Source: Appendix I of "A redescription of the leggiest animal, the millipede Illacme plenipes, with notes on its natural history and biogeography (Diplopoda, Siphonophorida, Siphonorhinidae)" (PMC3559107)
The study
The authors redescribe a very rare, eyeless burrowing millipede from San Benito County, California, using museum specimens and newly collected animals. They combine measurements, electron microscopy, DNA barcodes, distribution modelling and observation of live animals.

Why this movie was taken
It documents the living animal alongside the anatomical description of preserved material. It shows one adult female (specimen SPC000931, 170 segments, 662 legs), collected in the Gabilan Range and kept alive for a few days. She is in a glass petri dish, untreated and unstained, filmed in colour with a Nikon Coolpix 995 camera on a Leica 12.5 stereomicroscope. The body is cream-coloured, with a translucent cuticle; the head bears a pair of antennae, each of seven articles. Single panel; only part of the body is in view. No clock or scale bar is visible in the frames supplied, and the frame interval is not stated; measured females are about 0.5 to 0.64 mm wide.

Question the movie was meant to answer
How does the living animal move its body and appendages, and what is the shape of the female's head?

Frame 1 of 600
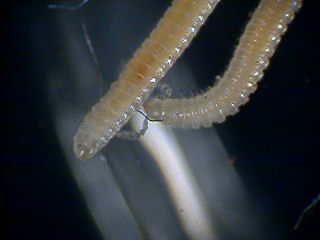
The animal is a living female *Illacme plenipes*, an eyeless burrower whose trunk is a long chain of short rings. In millipedes most rings are diplosegments carrying two pairs of legs, so length and leg number rise together, here to 662 legs on 170 segments. In very long burrowing millipedes, many short legs stepping in metachronal waves are thought to supply thrust, helped by muscles that pull and bend the rings [PMC8677783]. Without eyes, she probably depends on touch and chemical sensing by the antennae to find her way. The movie asks how trunk, legs and antennae work together in life, and what shape the head has.

At this moment the trunk is flexed, and the head end, on the curved stretch, is tucked against and partly beneath a straighter stretch. Parts of both antennae show on either side of that overlying stretch, so the curved stretch carries the head. Its rings spread along the outer side and crowd along the inner side, showing how the many joints share a bend. Fine projections on its inner margin are probably legs. The straighter stretch ends in a blunt, rounded tip without antennae, presumably the tail, and its translucent cuticle reveals a darker patch inside, possibly gut contents. One frame cannot show whether she is walking.

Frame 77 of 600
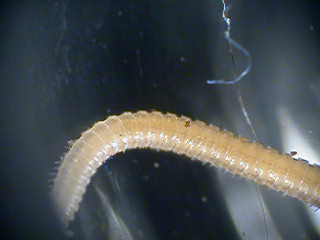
The millipede is walking and steering from the front: the head leads, and the flexible trunk follows. Her head slides out from beneath the other stretch, whose legged tip draws away by a fraction of a trunk width and bears no antennae, confirming that it is the tail.

The head is small, narrower than the trunk and tapers to a wedge. Its elbowed antennae, thickened toward their ends, spread and change posture as it swings first one way and then back, probably sampling by touch and chemistry in the absence of eyes.

Dirt stuck to the trunk advances past a fibre in the dish, confirming real travel rather than only movement of the view. Short legs fringe the trunk and probably supply the thrust. The front bend reverses, presumably through muscles shortening on alternate sides, and the head end now curls away out of focus, hiding the antennae.

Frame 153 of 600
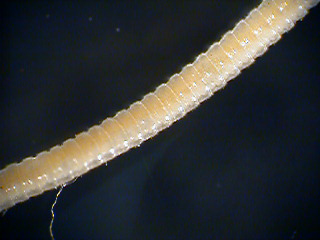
The trunk keeps travelling headward along a sinuous course, with successive rings feeding through the same turn. Most of the shift toward mid-body is the view panning backward, but dirt stuck to the trunk also passes a debris clump lying in the dish, so she really is advancing. At first the trough of the S-shaped bend stays near that clump while rings move through it. Each ring therefore flexes as it reaches the turn and then relaxes, probably by shortening muscles on one side and passively following its neighbour. Only later does the bend open into a gentle arc.

The rings there look longer and their seams clearer. They may be telescoping outward as the bend relaxes, but a tilted body or larger mid-body rings could look the same. Paler scalloped margins flank the darker interior, probably the translucent ring edges beside gut and other tissues. The legs are mostly hidden beneath, so their stepping pattern cannot be read.

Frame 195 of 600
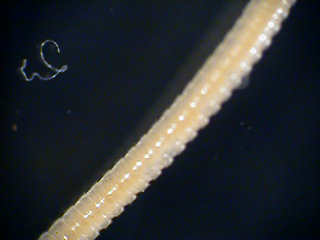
The trunk now runs as a gentle bend, with the turn shared across many rings so that no single joint flexes much. Most of the apparent change is the view sliding along her body, since debris lying in the dish sweeps past with it. Measured against that debris, the trunk shifts sideways by only a fraction of its width, so this stretch largely keeps its course. Without a dependable landmark on the cuticle, I cannot tell how far she advances here.

The newly seen stretch shows projecting, overlapping ring edges on one flank where the earlier stretch looked smoother, supporting the idea that the pale margins are translucent ring edges, probably their lateral lobes. This suggests the trunk is rolled slightly about its long axis, though lighting may contribute. The far rings blur beside a faint band that looks like a shadow or reflection, so that part may be lifted off the glass. The joints probably allow such small twists and rises to add up along the chain. The legs remain hidden.

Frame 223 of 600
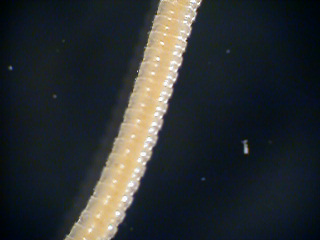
The trunk swings sideways and back while keeping a gentle bend. Relative to dish debris, it first shifts by more than one trunk width toward the outside of its curve. It then slides back toward the inside by about two-thirds of a width. Neighbouring rings go together both times, without any one joint kinking. A small fibre hooked on the outer flank is carried headward by more than half a width during the outward swing, so she still advances here. A pull from the body ahead should draw a curve inward, so the outward swing more likely reflects a push from rings behind or active flexing. The return could be corner cutting, especially if short legs grip glass poorly. The rest of the change is mainly the view moving along her body.

Sharper focus shows transverse ring seams, and the translucent flanks contrast with a golden core, probably gut and surrounding tissue. Tiny points projecting from the inner flank at ring-like intervals are probably leg tips. The faint parallel band also flanks sharply focused rings, so it was weak evidence that part of the trunk was lifted. Leg stepping is still hidden.

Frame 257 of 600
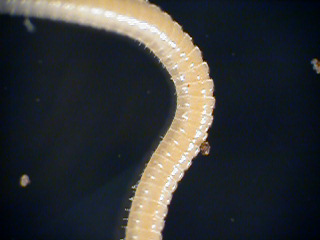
The trunk is again feeding through a tight turn, and this stretch carries a clear landmark. A dirt clump stuck to her outer flank moves headward by about one and a half trunk widths relative to a loose clump and specks on the dish, leaving the crest of the bend behind. Those rings have therefore passed the turn while others enter it. The crest itself slides about one trunk width toward the inside of the curve, supporting the idea that rings drawn by the body ahead cut corners. Active flexing farther back could contribute. Much of the remaining change is the view panning tailward.

At the bend, ring edges stand out like steps on the outer side and crowd inside, so neighbouring rings probably telescope apart and together while muscles shorten on the inner flank.

The fine projections there, some seemingly paired, are probably leg tips, fitting two leg pairs per ring. Their stepping rhythm remains unresolved.

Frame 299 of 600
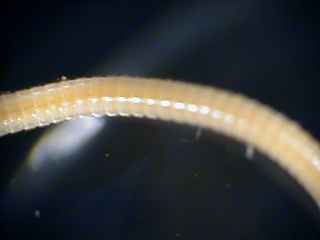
The rings first follow one another through the same turn, and then the advance stalls. For the first half of the interval the crest of the bend hardly shifts relative to a loose dish clump. Meanwhile the dirt ahead of the bend and a pale fibre clinging to her inner flank behind it both move headward at about the same pace, the dirt by about one and a half trunk widths. The trunk between them therefore advances almost as one length, with little net telescoping, and each ring probably bends as it enters the turn and relaxes as it leaves.

In the second half the fibre stops gaining ground, and the bend slides toward its inside by more than half a trunk width. The fibre goes with it and slips slightly tailward. Sideways yielding thus replaces forward travel here, for a reason the frames do not show.

Rings in and behind the bend blur while dish specks stay fairly crisp, and the faint band beside the inner flank separates from the body. Together these suggest that this stretch arches off the glass, reviving an idea I had called weak. Rings lifted this way would be carried by neighbours whose legs still grip.

The view then slides tailward to a gentler arc. The diffuse bright shape behind it cannot be identified, and leg stepping remains hidden.

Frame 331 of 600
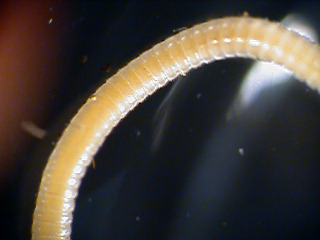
The trunk now slips backward while its bend tightens. Relative to loose specks in the dish, a dirt particle on the outer flank moves about half a trunk width tailward during the first two-thirds of the interval, then recovers part of that ground. The clinging fibre, which lies ahead of this particle, is carried well over one width, mainly sideways toward the inside of the curve and slightly tailward. The two stay about equally far apart while the trunk between them swings by about 16 degrees. That stretch therefore turns without much telescoping, probably through shortening of inner-flank muscles at the joints around the crest.

Legs may be stepping in reverse, or bending of the body ahead may be pushing the rings back; the frames do not separate these. Rings ahead of the crest stay blurred while dish specks remain crisp, so that part probably still arches off the glass.

The view pans tailward, revealing a sharply focused trailing stretch that curves the same way. Its regular seams show a turn shared by many joints. Legs along the bright, scalloped inner margin remain unresolved.

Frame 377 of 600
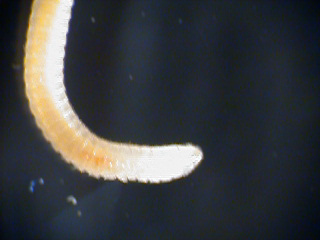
Her trailing end now yields sideways more than it advances. At first another dirt particle and a brown fibre, both attached farther back than the earlier landmarks, slide about half a trunk width toward the inside of the curve, relative to dish specks, with no clear headward gain. Later the fibre edges headward, and the bend in front of the tail keeps shifting inward while the tail tip stays almost in place. Rings ahead are probably pulling the loop across the glass, feeding it slowly through the turn, while active flexing could add to the shift.

The view pans tailward to a blunt, short-tapered tip without antennae, probably the tail seen in the first frame and unlike the narrow wedge of the head. A reddish-brown patch beneath the translucent cuticle just ahead of it resembles the darker patch seen then, fitting gut contents in the hindgut. The whiteness behind it is largely overexposure, so it does not show an empty gut. Scalloped margins mark the ring edges, but leg stepping remains unresolved.

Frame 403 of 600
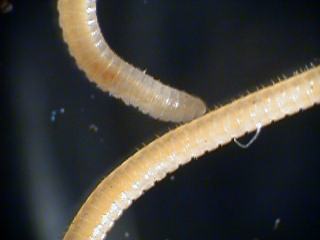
The tail end swings toward the outside of its bend by about 20 degrees, while another stretch of her trunk sweeps up to meet it. The tail starts before they touch, so that stretch cannot have pushed it at first. Muscles along the outer flank probably shorten, or inner ones relax. Relative to dish specks, the reddish patch shifts headward by about half a trunk width, so she still advances slowly here.

The other stretch slides sideways by well over a trunk width, crosses over the tail tip, then pivots and straightens with little lengthwise travel of its attached fibre. The tip then slips clear and rests against its flank. She thus tolerates contact between her own stretches, at least briefly.

With less glare, the rings behind the patch really are paler and more translucent, perhaps younger rings or an emptier hindgut. Fine points fringe one flank of the crossing stretch, often at ring-like intervals; they are probably leg tips, but I cannot follow a stepping wave.

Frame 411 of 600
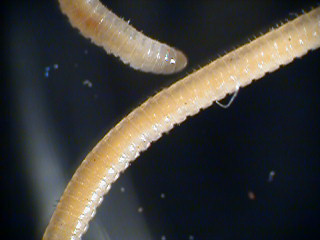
The tail has come free of her other stretch, mainly because the animal keeps walking forward. Against loose specks in the dish, the reddish hindgut patch, a projection on the inner flank and the tail tip all shift headward by roughly a third of a trunk width. They keep their spacing, so these last rings are probably drawn along as a unit by the body ahead, without a strong flick or visible telescoping. No recoil follows contact, supporting the idea that she tolerates touching herself.

The contacted stretch now also travels lengthwise, unlike the pivoting before. Its fibre and a dark spot slide about half a trunk width toward the bend, which is headward if this is the bend the fibre trailed earlier. The bend opens slightly and shifts inward by less than half a width, so most rings follow the track with mild corner cutting.

The probable leg tips still fringe the outer flank at ring-like intervals, but I cannot follow individual steps.

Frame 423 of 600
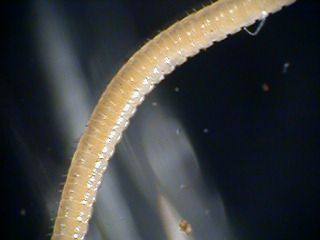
The front of this bend is probably drawing the trunk behind it broadside across the glass. Three dark cuticle spots and the clinging fibre keep almost the same spacing and orientation, yet all move together by about one trunk width relative to loose dish specks. Near the fibre this travel is almost wholly sideways, toward the inside of the curve; farther forward, where the trunk turns, a growing share of it runs headward along the body axis. The leading rings thus come closer to following their own track, while those behind cut the corner more than in the last interval. Active swinging farther back could contribute.

The constant spacing argues against telescoping here. The shift is fairly steady, without a flick, and the tail tip moves only slightly while it remains in view, so the gap between them widens mainly because this stretch slides away.

The view moves headward, showing probable leg tips along the outer flank there too, but no stepping wave can be followed.

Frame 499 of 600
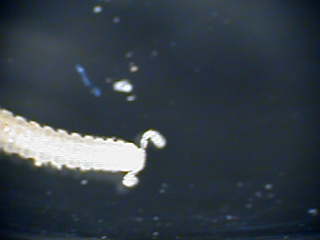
The head is steering away from the dish wall while the body keeps advancing. When the head comes into view, the wall-side antenna is close to the wall. Relative to loose dish clumps, the head then moves about three trunk widths, partly forward and partly away from the wall, and the front rings swing by roughly 35 degrees. Touch through the antenna may have triggered this turn, but contact is not clearly visible. Muscles on the flank facing away from the wall probably shorten, spreading the bend over many joints.

Both elbowed antennae change posture, fitting active sampling. The head now looks blunter than the wedge I described, though tilt and overexposure could hide its taper.

Most other change is the view panning headward. Farther forward, translucent lobes line both flanks, suggesting these rings lie back-up with legs beneath. Farther back, legs show on opposite flanks in different views, so the trunk probably twists along its length or rolls. No stepping wave can be followed.

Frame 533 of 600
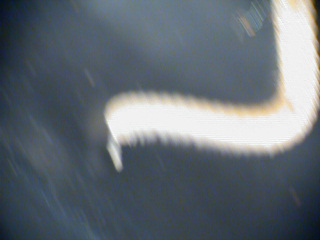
She turns her front end through roughly a half circle, first toward the dish wall and then back along and away from it. The front joints bend a few degrees each, probably as muscles shorten on the inner flank. Against a loose fibre and clump, her head advances about two trunk widths toward the wall, with both elbowed antennae spread ahead, then swings through the turn at the edge. One antennal tip closes on its own reflection at the base of the wall, so it probably touches the glass. The head is already turning before this, so such a touch may guide the reversal but did not start it. My earlier steering away from the wall was therefore only brief.

The front trunk also slides sideways toward the inside of the turn. The last part is fast and streaked, so dish movement may contribute. By the end the bend has become an S, the foremost rings curling the opposite way.

The head narrows clearly to a cone during the approach, supporting the wedge shape over the blunt view. Regular points on the outer flank are probably leg tips, but stepping is unresolved.

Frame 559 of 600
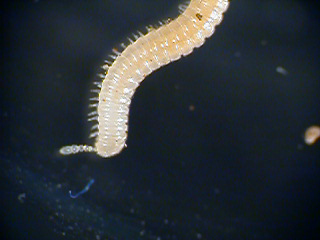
She is sweeping her front end sideways, along the debris near the wall and slightly away from it, and then seems to back up. Against a loose clump and speck, the head swings inward by about three trunk widths, then stops and draws back slightly. A dark spot stuck farther back shifts about one width tailward while its distance from the head barely changes. The front therefore retreats with little telescoping, either through reversed stepping or a pull from behind; movement of the unseen trunk could contribute.

The antennae act independently: one stretches out sideways, showing beadlike articles and a thick end, while the other folds out of view. This fits continued probing. The blunt front margin, with antennae emerging beneath it, is probably the first ring covering a downturned head, a better explanation for the earlier blunt view than overexposure.

Sharp focus confirms slender legs on one flank and ring lobes on the other, so the body is probably rolled. I still cannot follow a stepping wave.

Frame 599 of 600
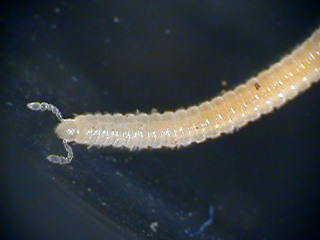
The millipede ends her retreat, brings her head back out and walks forward again. Against a loose dish speck, the spot stuck to her trunk first slips about two-thirds of a trunk width tailward while the head draws back and aside. The spot then moves headward by about three widths, and the front swings first toward the wall and then away from its nearest edge, finishing in a gentle arc. Resumed leg thrust probably drives this, with flank muscles steering, though no stepping wave is visible.

The hidden antenna reappears and both spread, fold and re-extend at their elbows, as expected for touch and chemical probing before a new course. The small, conical head now projects ahead of the first ring, supporting my reading that it had been tucked down. The head-to-spot length grows slightly, mostly from straightening and untucking, perhaps with some telescoping. The leg row slips under one flank and ring lobes appear on both, so the roll has largely reversed, leaving her back-up.

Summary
A chain of short, jointed rings carries this eyeless millipede: many legs presumably push, muscles between rings bend the trunk, and the antennae probe ahead. No clock is shown, so times are frame numbers. At frames 1–77 the head emerged from beneath the tail and led the body away. At 77–277 the trunk advanced along curves. It swung outward by more than a trunk width and partly back (195–223), cut a corner (223–257), then passed through nearly the same turn (257–277). The advance stalled (about 280–299), and the stretch behind the bend slipped about half a width backward as the bend tightened (299–321). At 331–411 the loop behind was drawn inward, the tail swung, and another stretch crossed it and then slipped clear without visible recoil. Sideways sliding without telescoping continued at 411–423. The head then steered briefly away from the dish wall (by 499), approached it and turned through about a half circle (499–533). It swept sideways, began backing with its head tucked (533–559), backed further, then re-extended its head and antennae and walked forward (559–599).

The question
The movie answers this partly. Trunk movement is clear: bends are shared among many rings, which either follow a turn (257–277) or slide sideways (195–223, 411–423), and parts of the body can also move backward (299–321, 549–570). The elbowed antennae spread, fold and re-extend, sometimes independently (26–60, 499–599), as in the related *I. socal*, which probes ahead with one antenna at a time [PMC10308430]. Legs appear as fine points or slender limbs (257, 423, 559), but no stepping wave can be followed, so how they drive walking is unanswered. The head is small, narrower than the trunk and tapers to a blunt-tipped cone, best seen around 20–26 and at 599, and again as she nears the wall (about 505–511). This fits the triangular female head described for the genus [PMC5096369]. It looks blunt at 499 and 559, probably when downturned beneath the first ring. Mouthparts are unresolved.

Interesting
1. Rings follow one track at some times and slide broadside, outward or even backward at others. Legs may grip smooth glass too weakly to resist pulls from ahead and pushes from behind. The sliding is fairly certain, the cause is not. Film whole animals on glass, rough agar and in soil tunnels, tracking marked rings.

2. Near the wall, she tucked her head, folded one antenna and backed up before walking forward again. This could be a touch-triggered escape from dead ends. Alternatively, the tuck may be the head nodding that *I. socal* uses to widen crevices, and turning along the wall may reflect that species' tendency to keep contact with surfaces [PMC10308430]. I am moderately sure of the retreat, but unsure of the trigger, since an antenna probably touched the glass only once, near 515, well before the retreat. Touch single antennae repeatedly, or use blind-ended channels, with sham controls.

3. A reddish-brown patch lies just ahead of the paler tail rings (1, 377–411). It could be food in the hindgut, with emptier gut or younger rings behind. The patch is certain, its identity is a guess. Follow it over hours for movement or expulsion, examine faeces, and section or micro-CT the tail.

